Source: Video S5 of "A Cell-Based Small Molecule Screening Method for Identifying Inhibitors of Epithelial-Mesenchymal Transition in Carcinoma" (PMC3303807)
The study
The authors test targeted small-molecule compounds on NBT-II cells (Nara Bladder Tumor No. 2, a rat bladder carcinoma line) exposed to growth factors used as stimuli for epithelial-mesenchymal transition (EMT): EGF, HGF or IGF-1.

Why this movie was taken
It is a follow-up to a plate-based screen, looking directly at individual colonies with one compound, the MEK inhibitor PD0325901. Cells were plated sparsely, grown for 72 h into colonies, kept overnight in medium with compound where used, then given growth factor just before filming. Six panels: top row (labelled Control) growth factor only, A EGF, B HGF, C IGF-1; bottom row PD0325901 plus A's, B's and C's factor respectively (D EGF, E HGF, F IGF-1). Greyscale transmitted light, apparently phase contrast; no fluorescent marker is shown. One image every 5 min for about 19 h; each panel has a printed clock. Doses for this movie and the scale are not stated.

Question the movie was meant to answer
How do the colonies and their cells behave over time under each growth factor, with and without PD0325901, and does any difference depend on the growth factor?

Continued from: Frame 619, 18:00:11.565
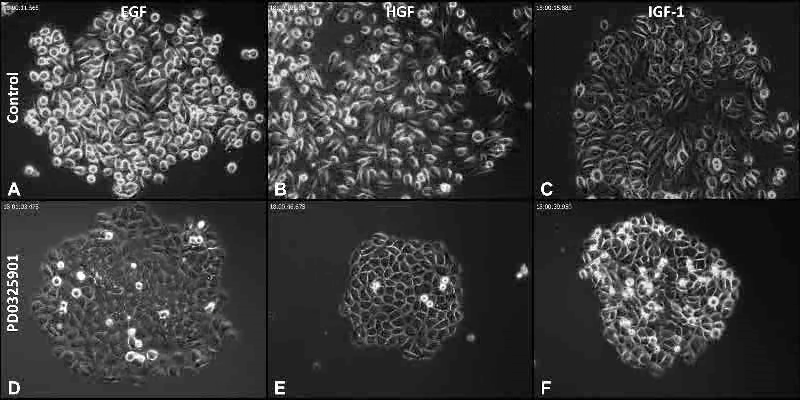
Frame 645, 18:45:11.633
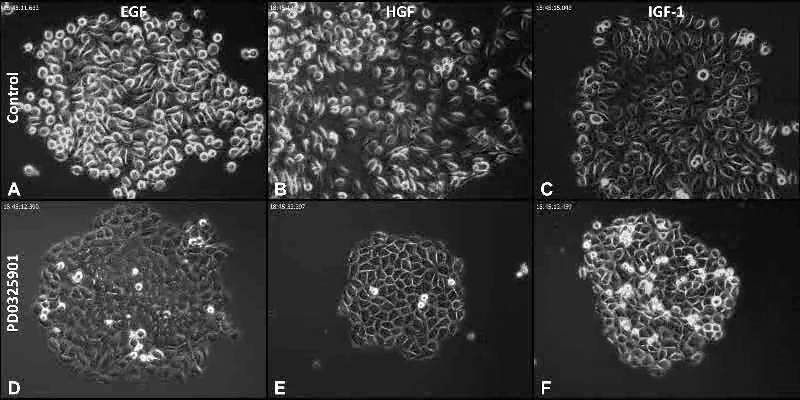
Nearly nineteen hours in, HGF has produced the loosest organisation. From about 18:30, spindle cells draw apart to open connected sparse areas through the mid-colony, leaving denser groups above and below; earlier gaps refilled, so this may again be transient traffic. EGF-treated cells still loosen without dispersing: the narrow lower protrusion opens into a broader fringe of round cells, the upper-flank notch fills, and the isolated cell stays put. IGF-1-treated cells lose radial alignment after about 18:30 as they shorten and fill the mid-colony opening, while a flank file reaches the edge of view. A lower interior cell already round at 18:15 splits into a pair by about 18:40, so probable division continues while the colony loosens; another large cell rounds up at the same time.

PD0325901 sheets stay cohesive under all three factors, supporting a shared MEK requirement for scattering. With EGF, several side cells look paired by 18:15-18:25, then partly dim, fitting division and reflattening. Not every pair does this: the doublet that formed near 10:40 is still rounded eight hours later, so its daughters may have failed to separate or re-spread. With HGF, the two right-margin bodies part by about 18:15, then overlap until only one is distinct near 18:40; the interior two turn about each other but stay rounded.

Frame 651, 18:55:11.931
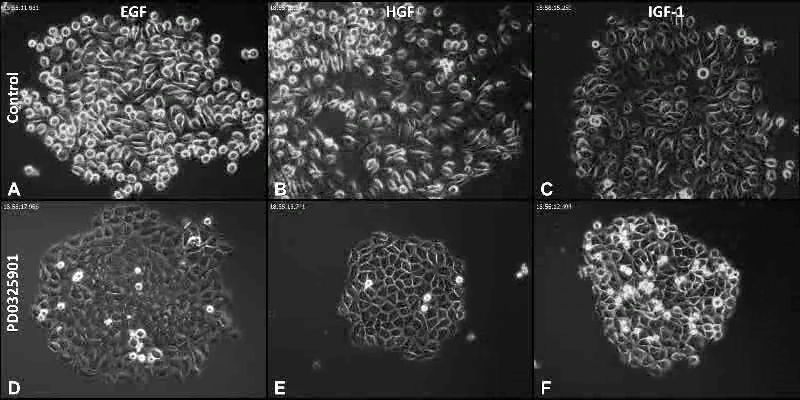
HGF-treated cells keep their contacts open rather than closing ranks. One sparse pocket in the mid-colony sharpens, bordered by cells, while spindles in the dense group above line up side by side, so loss of cohesion still coexists with local coordination. Ten minutes cannot show whether this pocket will refill as earlier ones did. EGF-treated cells also align in the upper colony and tongue, but the isolated cell and lower fringe barely move. With IGF-1, the large interior cell stays round, compatible with mitosis but undivided, and several round cells stand beyond the flank.

With PD0325901, borders remain essentially unchanged under all three factors. In the HGF colony, the two interior bodies move slightly apart. They came together from separate places around 18:00, so their parting is no sign of division; both are probably loosely attached, and whether they are alive is unclear. To the end, MEK inhibition separates scattering from probable division: factor-treated controls loosen and remix to different degrees, while inhibited colonies stay cohesive.

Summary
EGF, HGF and IGF-1 act through receptor tyrosine kinases that, in earlier work on NBT-II, loosen junctions and raise motility, partly through MEK-ERK. The EGF and HGF controls already looked loose at the start. By about 02:25 all three factor-only colonies were mobile, and by 04:50-06:40 HGF-treated spindles were pulling apart. EGF-treated cells shuffled, sent out chains and mostly rejoined the colony; one lone cell left and returned by about 10:30. IGF-1 loosened a tight colony, and cells separated beyond one flank from about 12:15. Gaps in the HGF and IGF-1 colonies repeatedly opened and refilled, so weak contacts probably persisted.

PD0325901-treated colonies stayed cohesive to 18:55 but were not static. They enlarged as continuous sheets, nearly doubling in area with EGF and with HGF and gaining about 45% with IGF-1. The controls at least doubled and partly left the field. Cells rounded, split and often reflattened throughout, so division probably contributed to sheet growth along with cell spreading.

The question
The movie answers the question partly. Comparing 00:00 with 10:00, 13:45 and 18:55, all three factors produce loose, motile colonies, while PD0325901 keeps cells together under each, consistent with a shared MEK requirement for scattering. In MCF7 cells, heregulin-driven dissociation is likewise blocked by MEK inhibitors (PMC3538754). What the inhibitor stops is loss of contact more than gain in area: at 04:50 the HGF colony had grown about 19% without inhibitor and 17% with it. This block of separation does not visibly depend on the factor, although sheet growth was least with IGF-1.

Here HGF gives the most open organisation, EGF the most crowded mass with frequent recapture, and IGF-1 broad spreading with late separation at one flank. Other factor-only colonies in four companion movies of the study support only part of that ranking. HGF again loosens strongly from colonies that start tight. EGF ranges from crowded to widely open, and IGF-1 from a nearly cohesive sheet to a loose crowd. In this movie, outside cells also merge with the HGF colony by about 11:40, and no unstimulated or inhibitor-only colony is shown.

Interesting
First, cells divided under PD0325901 with daughters resolved: two neighbours split at about 12:40 and 12:50 and one cell at 15:55 with EGF, and one at about 14:55 with HGF, the last reflattening within some 20 minutes. Rounding to splitting took about 15-25 minutes. Division may therefore need less ERK activity than scattering does, or may use other pathways. I am confident of division, but not of its rate. Histone-labelled nuclei, EdU and phospho-ERK measured across doses would test this.

Second, other rounded cells never flattened: a doublet lasted over eight hours with EGF, and one cell stayed round for ten hours with IGF-1. Bright rounded bodies rose from about 5 to about 30 with IGF-1 plus inhibitor, but not with HGF plus inhibitor. In companion movies they also accumulate in cohesive colonies given other inhibitors (gefitinib with EGF, A83-01 with IGF-1), so neither IGF-1 nor MEK inhibition need be the cause. Failed separation or re-spreading after division, mitotic arrest, extrusion or death are possible. Adjacent bodies can also form by sliding together (HGF plus inhibitor, 17:35-18:00), so a pair alone does not prove division. Caspase and phospho-histone H3 reporters in replicate colonies, with an inhibitor-only control, would separate these.

Third, HGF- and IGF-1-treated cells aligned around openings that later refilled (HGF 07:25-08:35; IGF-1 11:25-12:15). Residual contacts may coordinate movement, though shared chemical guidance is possible. I am moderately sure of the pattern. Cell tracking with E-cadherin imaging and calcium or cadherin blockade would test it.

